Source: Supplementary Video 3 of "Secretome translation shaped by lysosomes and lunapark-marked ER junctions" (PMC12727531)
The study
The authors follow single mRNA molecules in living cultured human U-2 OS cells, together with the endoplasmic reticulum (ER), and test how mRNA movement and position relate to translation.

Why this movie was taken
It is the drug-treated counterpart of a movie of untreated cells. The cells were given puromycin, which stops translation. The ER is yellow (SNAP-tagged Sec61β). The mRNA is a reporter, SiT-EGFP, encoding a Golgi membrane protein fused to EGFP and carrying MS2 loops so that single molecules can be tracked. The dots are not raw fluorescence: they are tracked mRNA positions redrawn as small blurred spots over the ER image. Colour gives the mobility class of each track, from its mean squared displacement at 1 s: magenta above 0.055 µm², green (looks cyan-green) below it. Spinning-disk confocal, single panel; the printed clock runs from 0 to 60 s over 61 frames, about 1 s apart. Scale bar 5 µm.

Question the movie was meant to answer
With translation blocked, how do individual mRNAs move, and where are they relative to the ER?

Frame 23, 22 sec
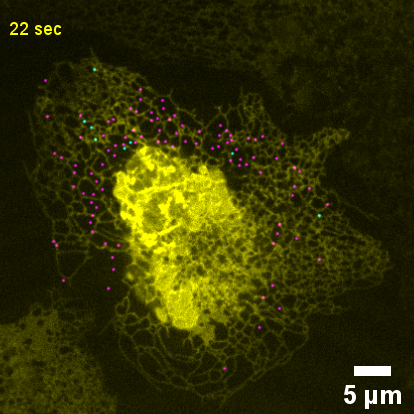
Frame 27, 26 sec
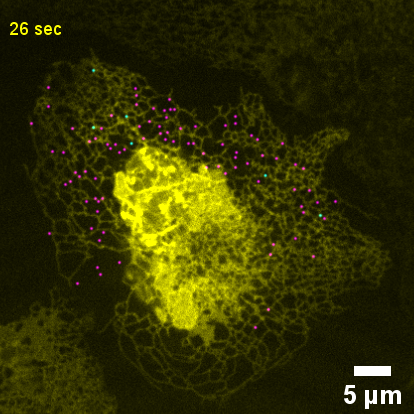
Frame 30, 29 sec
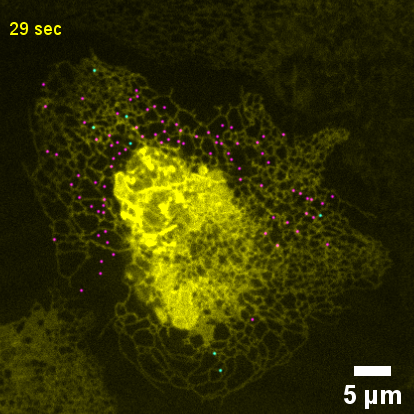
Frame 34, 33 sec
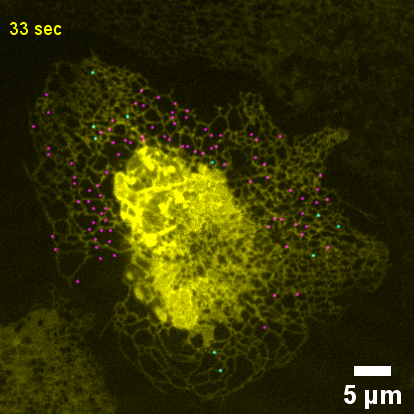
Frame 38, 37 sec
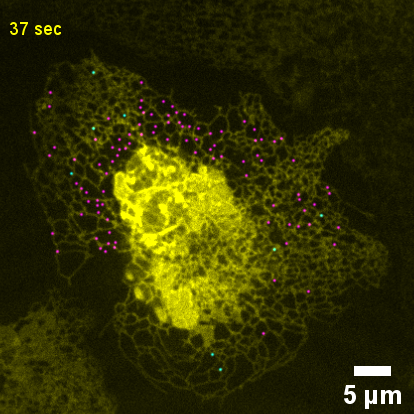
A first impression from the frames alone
Two long-lived holds begin mid-movie, as if mobile mRNAs are captured while translation is blocked. Seen: a slow-class mRNA appears across the nucleus at about 20 s and stays within well under 1 µm until about 58 s. A second appears near the upper web by 24 s and is at nearly the same point in the sheets to 60 s. Mobile-class mRNAs lie within 1-2 µm of the first site in the preceding seconds. Inference: if these are arrivals, holding is not only a remnant of ribosomes docked before the drug. It can be newly made, for example by a ribosome-independent receptor, an RNA granule or a confining pocket. Alternatives: the molecule was already there and came into focus, or it was tracked earlier under a mobile label.

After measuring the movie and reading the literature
MRNAs can slow down while translation is blocked
With protein synthesis blocked by puromycin, two messenger RNAs do sit still from mid-movie for more than 35 seconds, but neither is seen arriving; in raw images of one cell with a different reporter, 6 of 44 clearly followed molecules slow abruptly under the drug, for an unknown reason.

Secretory-protein mRNAs normally sit still on the ER because ribosomes translating them are docked there. Puromycin should free them. The finding asks whether some stop anew while the drug is present. The deciding test, raw signal traced back from each onset, cannot be run for these two dots; the movie shows redrawn tracks only.

Both holds exist. One slow dot stays from frame 21 to 60 (Rg 0.23 µm), another from 24 to 61 (Rg 0.21 µm). The ER neither drifts nor blurs at the onsets.

Capture is not shown at either site. Colour is one label per track, and neither slow track contains an approach. At the first site the neighbouring mobile dots are still present when the slow dot appears, so it is an extra, already still molecule. At the second, a mobile-class particle had loitered for 22 s, vanished for one frame, and the hold began 0.57 µm away: tightening in place, or one molecule cut in two, fits better than arrival. Nearby mobile dots mean nothing. Slow dots often go dark and return, 11 of 42 onsets against 1 expected, and untreated cells show mid-movie onsets in 87 of 165 long holds. Within main-movie tracks only 4 of 91 slow, and one survives scrutiny.

The broader idea has separate, narrow support. In raw images of another ER reporter under puromycin (Video 6, one cell), 25 of 111 dark tracks change mobility where 1.1 are expected, 11 slowing and 14 speeding. Slowing is therefore not the commoner change. Among 44 tracks with no ambiguous link, 6 slow and none speeds up. At (329,234) a spot moves in and its mean squared step falls from 0.103 to 0.004 µm², SunTag near zero. What is seen is slowing. ER contact, ribosome absence and the holder are untested.

The paper reports the slow remainder, about 21% (Fig. 1b,c), but not its timing, and assumes no switching within the imaging window. Slow ribosomes fall only from 13% to 10% in puromycin (Extended Data Fig. 2e), and puromycin permits initiation, so brief ribosome docking remains a serious alternative. Switching is no rarer in treated than untreated tracks (4 of 91 and 11 of 251 slow).

The nearest live study follows NOTCH2 mRNA and reports that its static population shrinks in puromycin; ribosome-free retention is known from fixed cells. What is left as new is slowing of single live molecules during the drug. Raw MS2 with ER, in puromycin plus an initiation inhibitor, would decide its cause.

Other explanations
(1) Already present, then detected (focus, blinking, threshold). For: 11 of 42 onsets are re-detections versus 1.0; site 1 starts at rest. Against: 20 earlier frames show nothing within 0.3 µm of site 1; a particle was drawn round site 2 throughout. Site 1 about 0.65.
(2) Earlier track carried the mobile colour. For: one colour per track by Methods; site 2 pre-track. Against at site 1: both neighbours are accounted for. Site 2 about 0.6.
(3) True arrival and capture. For: 6 of 44 unambiguous slowings in Video 6; 18 of 249 mobile tracks in the main movie contain a >=8-frame hold versus 5.0 shuffled (max 9). Against: that shuffle also removes ordinary confinement, several sites were already occupied, and the stricter step-size test leaves 1 of 91. Site 1 about 0.25, site 2 about 0.2.
(4) Chance low MSD. Unlikely for 38-40 steps; may explain the many 3-5-frame slow dots; the supplement concedes short-track false positives.
(5) Residual or new ribosome engagement. Puromycin permits initiation (established knowledge); a short nascent signal anchor could dock without SunTag. Extended Data Fig. 2e: slow ribosomes are 13% untreated and still 10% in puromycin; the authors allow incomplete ribosome release. Not excluded, and a serious rival to any ribosome-free reading.
(6) RNA granule, confining ER mesh, stiffer surroundings, or ribosome-independent receptor. Untested.
(7) Identity swap in Video 6. Explains some switches: all 14 speeding tracks have at least one ambiguous link (5 have none within 8 frames of the switch). It does not readily explain the 6 clean slowings.

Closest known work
NEAREST: PMC11275710 (opened): live single endogenous NOTCH2 mRNAs, static and mobile populations; the static one falls rapidly with puromycin. Same kind of experiment; the passages read describe populations, not single molecules switching under the drug.
PMC3362647 (opened): fixed, extracted cells; about half of ER mRNA stays after puromycin+EDTA or homoharringtonine; p180 promotes ribosome-independent retention. Same: holding without ribosomes. Differs: population, fixed, retention.
PMC4582399 (opened): Sec61b and nesprin-2 mRNAs targeted to and kept on ER partly without translation; fixed-cell foci.
PMC9217131 (opened): live XBP1 mRNA with ER marker; recruitment needs the HR2 peptide; authors speculate on translation-independent recruitment.
PMC2248262: tried, not in the open collection; not used. PMC10088059: search listing only.
LEFT AS NEW: single live molecules slowing mid-track in puromycin, 6 of 44 unambiguous tracks in one cell.

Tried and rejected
Nearby mobile dots as approach: rejected, they are nearly always nearby. Stage or focus jump: rejected. Excess of mobile-end to slow-start joins in the main movie: 3 vs 1.4 at 0.6 µm, and 4 vs 2-4 at 1 µm, not significant; the same test finds 22 of 595 vs 4.0 (max 8) in untreated Video 2, so it can detect an excess.
Capture rate in puromycin versus untreated: the step-size test gives 11 slowing of 251 tracks untreated (3 speeding) and 4 of 91 treated (2 speeding), essentially equal at 4.4%. So there is no sign that puromycin raises or abolishes switching, and numbers are small.
Holds embedded in mobile tracks at (95,139), (124,149), (130,142): not counted, already occupied, identities may swap. (141,135), mobile 23-33 then held 34-49: a lead only; links at 32, 34 and 36 are ambiguous, and it did not pass p<0.01 in a check.
Video 6: (356,65), named in my first draft, has p=0.01 and is dropped; (142,233) has 2 ambiguous links and is not in the six; (352,193) speeds up instead. The earlier 16 of 54 vs 6.8 (max 11) hold count also removes confinement in its null and included bright-green spots; replaced by the step-size test.
Two immobile 'mobile' tracks at (370,398) and (386,397) are scale-bar text. Video 6's caption gives its bar as 1 µm; I took 5 µm, since otherwise the nucleus would be about 5 µm long (inference). This does not affect the permutation test directly, but does affect linking distances and MSDs in µm.

